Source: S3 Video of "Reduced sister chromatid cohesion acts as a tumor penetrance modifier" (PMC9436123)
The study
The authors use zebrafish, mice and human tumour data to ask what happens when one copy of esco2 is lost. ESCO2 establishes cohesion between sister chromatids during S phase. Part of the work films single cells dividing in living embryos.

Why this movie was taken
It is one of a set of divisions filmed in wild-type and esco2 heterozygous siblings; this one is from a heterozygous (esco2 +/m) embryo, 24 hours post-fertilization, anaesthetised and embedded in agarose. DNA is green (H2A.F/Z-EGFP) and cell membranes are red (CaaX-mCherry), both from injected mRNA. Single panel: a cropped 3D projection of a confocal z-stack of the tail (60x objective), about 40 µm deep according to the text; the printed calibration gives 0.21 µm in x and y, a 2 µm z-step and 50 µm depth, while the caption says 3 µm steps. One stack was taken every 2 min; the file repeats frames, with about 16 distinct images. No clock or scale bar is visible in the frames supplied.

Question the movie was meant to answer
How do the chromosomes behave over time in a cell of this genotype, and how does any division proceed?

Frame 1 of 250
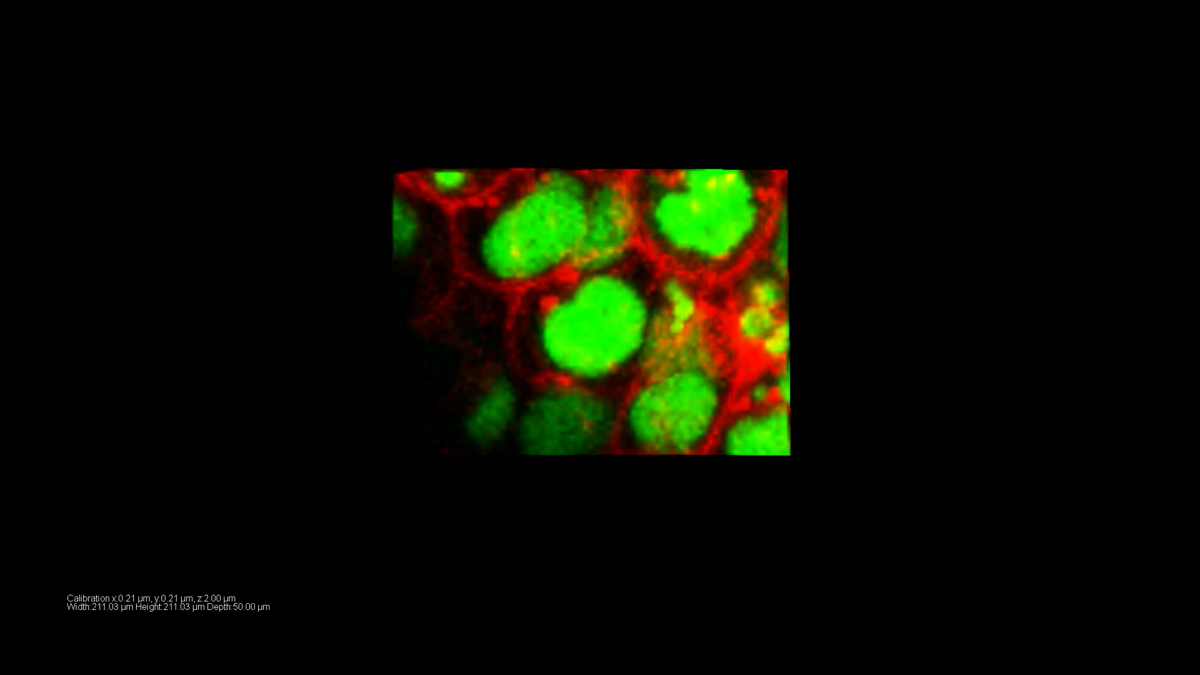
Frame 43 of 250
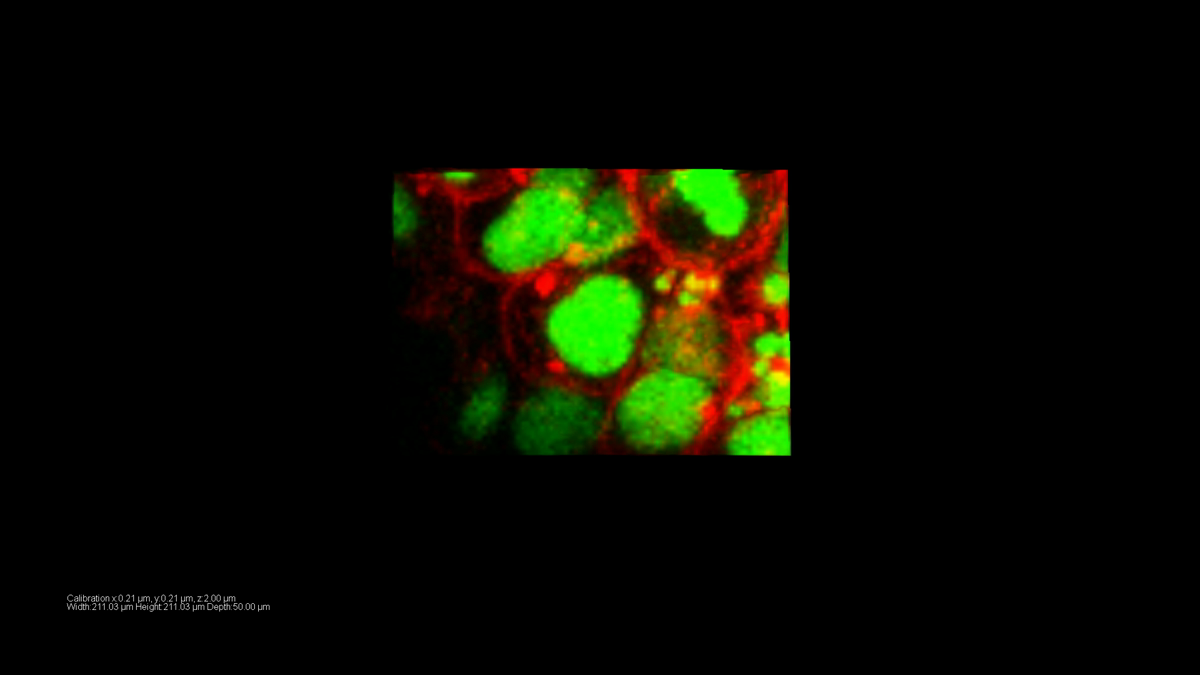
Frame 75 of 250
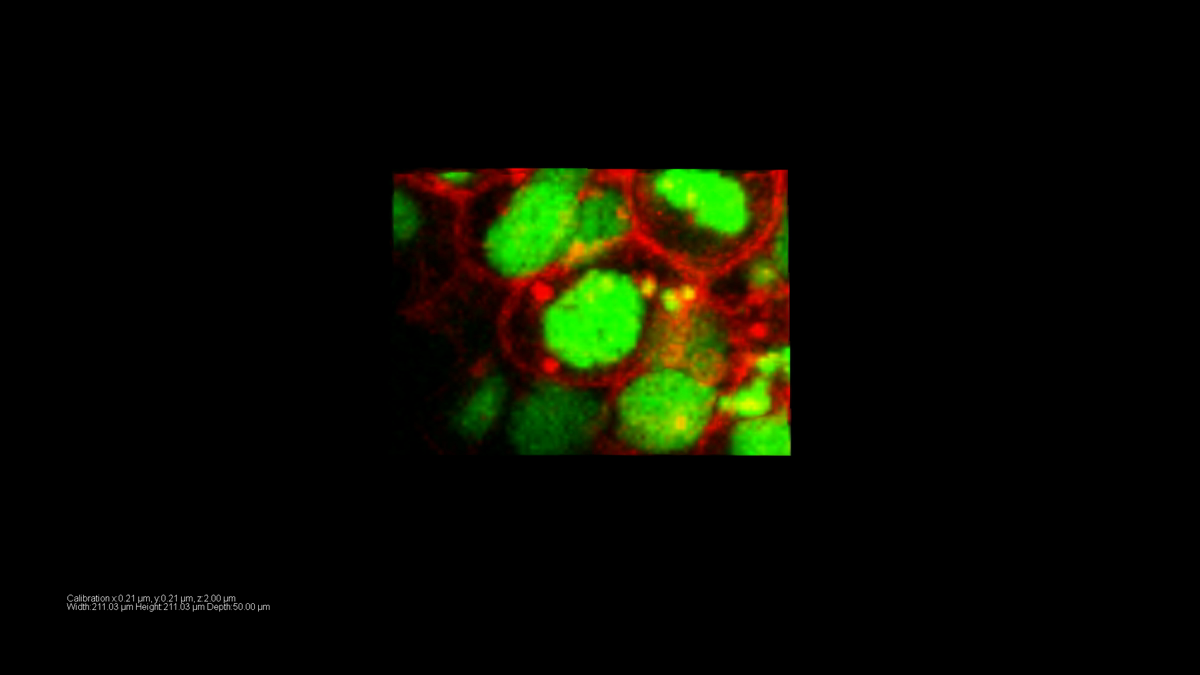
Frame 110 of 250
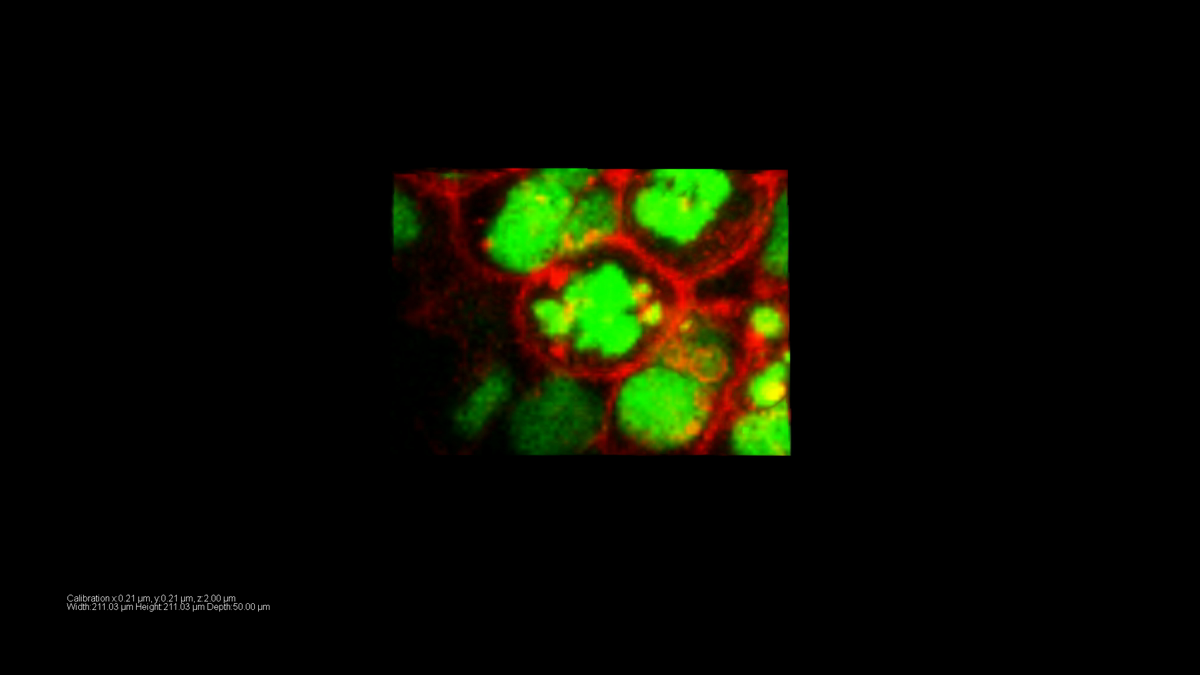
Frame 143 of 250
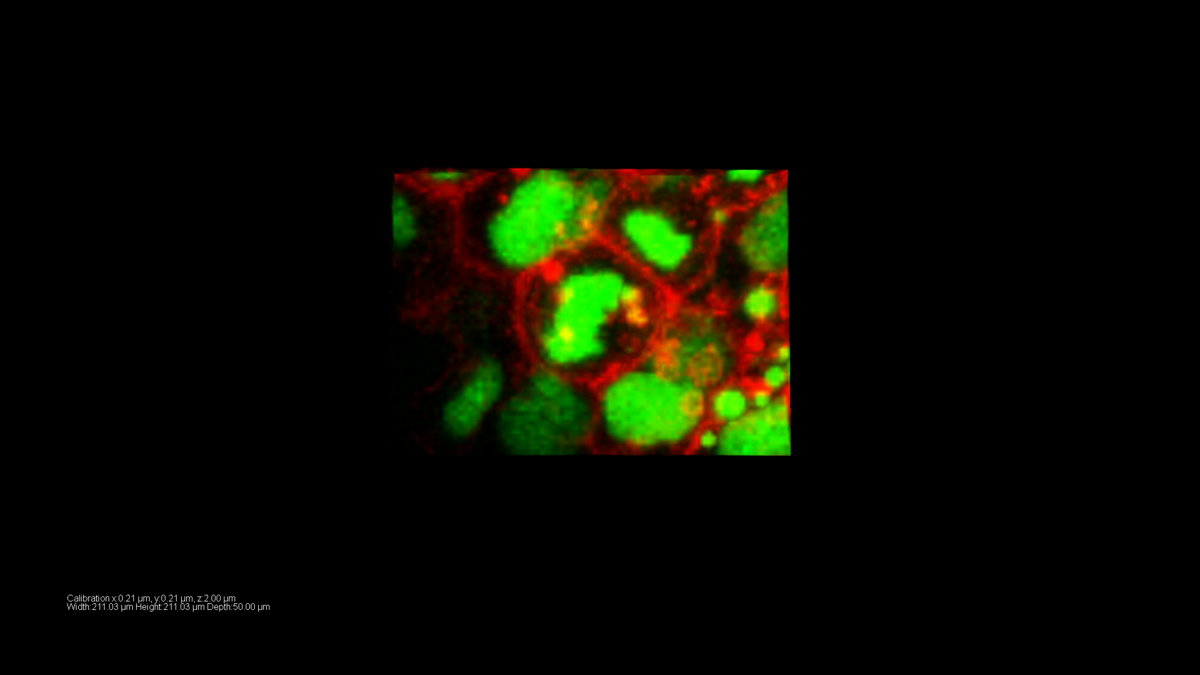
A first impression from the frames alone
Cell-corpse fragments may enter the central cell just as it goes into mitosis. Seen: a beaded histone-positive clump beside the central nucleus breaks into round dual-marker bodies (43-63). One reaches the nucleus by 75. By 97-110 several lie inside the rounded outline of the mitotic cell, although that outline was hard to trace on this side earlier. Known: embryonic epithelial cells can engulf apoptotic bodies. Inference: a cell committed to division may take up debris within a few minutes of nuclear envelope breakdown, or mitotic rounding may enclose fragments already in its cytoplasm or in an invagination. Uptake at mitotic entry would be unexpected, because many cells are thought to reduce endocytosis in mitosis. A projection up to 50 µm deep could place bodies above or below the cell inside its outline.

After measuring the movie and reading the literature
Debris-like bodies end up inside a dividing cell's outline
In one fish embryo cell entering division, small bodies carrying both DNA-protein and membrane labels come to lie beside the chromosomes within the cell's outline, but the flattened view cannot show whether it swallowed them then, already held them, or merely lies above or below them.

The test that would settle this, optical sections showing membrane around each body, cannot be run: the movie is a flattened projection. What follows concerns 1 cell in 1 movie.

The movie contains 16 real time points, called s1-s16. Beside the central nucleus, at a corner where three cells meet and next to a granular neighbour, lies a clump carrying both the histone and the membrane label. It has already split into several round bodies at s3 (frames 25-42), slightly before the window given. From s3 to s8 bodies lie ever closer to the nucleus: the nearest goes from 91 to 47 px from its centre, with one small step back, and the others from about 100-120 to about 50 px. By s7-s8 they are within the complete red ring of the rounded cell, and a cluster stays there in 7 of 7 stacks to s14. So the visible events are real, though individual bodies cannot be linked with certainty.

That they enter the cell is not established. The cell's corner pulls in over the same interval, from about 126 to 88 px by eye, so part of the apparent entry is rounding. Until s5 the neighbour's haze overlaps the outline, so no membrane can be followed. A dual-label spot already touches the nucleus at s3, which suggests that the cell, or something stacked on it, held such bodies before mitosis. Even at s7-s8 only the upper body has a dark gap from the membrane; the lower ones do not.

I favour vesicles containing debris, at least partly internal beforehand, about 50%. Bodies above or below the cell (25%) and fresh uptake at mitotic entry (20%) remain open. Vesicle identity, corpse origin and transport are untested. The right-hand cluster lies on a spindle-pole side, but the left-hand spots mostly overlie chromatin, which is against a general movement to poles. Spots over both daughters at s15-s16 are weak evidence because green is saturated there.

None of five other movies shows a comparable event by eye, but they are dimmer and this was not a sensitive test. Nothing here bears on esco2.

The paper describes this division only as resolving congression defects and mentions no debris in the passages read. The green left lobe at s7-s9 is probably the defect meant; red-labelled bodies overlap it, so anyone scoring misplaced chromosomes should check the red channel.

Fish epithelial stem cells that engulf apoptotic bodies and then divide are published (PMC6400930), as is the sharing of phagocytosed particles between daughters (PMC2535564). Only uptake timed to mitotic entry would be new, and this projection cannot show it.

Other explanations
(1) Engulfment completed at mitotic entry (s3-s7): about 20%. For: the clump is at the three-cell corner beside a granular cell and other dual-label debris (s1-s3), then bodies lie within the ring by s7-s8; outer bodies start at 100-120 px, about at or beyond the 95-100 px membrane radius measured just beside them. Against: no cup or closing membrane is seen; the corner cytoplasm extends that far; a spot was already at the nucleus at s3.
(2) Bodies above or below the cell, in an overlying neighbour or macrophage process: about 25%. For: thick stack projected flat; the neighbour overlaps the outline in s1-s5; a very red, body-filled cell lies at the right; lower bodies show no gap from the membrane. Against: the haze withdraws to outside the ring by s8 while the bodies stay within it for seven stacks.
(3) Uncongressed chromosomes: about 5% for the right-hand bodies. Against: they are outside the nucleus before envelope breakdown and carry strong red. Likely instead for the green left lobe at s7-s9, which red bodies overlap.
(4) Splicing, drift or noise: rejected; bodies persist over many stacks while neighbouring nuclei move little.

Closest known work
Nearest: PMC6400930 (opened, text and legends only; its movie not seen): zebrafish basal epidermal stem cells engulf apoptotic bodies and are stimulated to divide; Fig 3f-h shows a dividing stem cell that has engulfed bodies. Same: a non-professional phagocyte in fish epithelium carrying debris in division. Differs: induced death; engulfed before division; the passages read give no interval to mitosis. Left as new: only uptake timed to mitotic entry, which is not shown here.
PMC11578469 (opened; only the abstract was informative): neighbouring stem cells take up apoptotic vesicles and proliferate.
PMC13522565 (opened): early zebrafish epithelia clear and push apoptotic targets with cups and arms; the passages returned did not address mitotic phagocytes.
PMC2535564 (opened): ingested particles are split between daughters of macrophage-like cells; ingestion precedes division.
PMC3924242 (not opened; abstract): clathrin-mediated endocytosis is shut down in early mitosis. It does not address phagocytosis.

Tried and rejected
Projected outline as proof of being inside: rejected for s1-s5, because a neighbour overlaps it. Dual spots on both daughters as proof of inheritance: weakened, green is saturated there. Two-pole clustering: not supported on the left side. Genotype comparison by dual-label area: uninformative. Native pixel size from image periodicity: ambiguous, so no µm values. My first crop missed the target cell. A search on endolysosomes at spindle poles found nothing useful. A last search on esco2 and apoptosis was refused, limit reached.

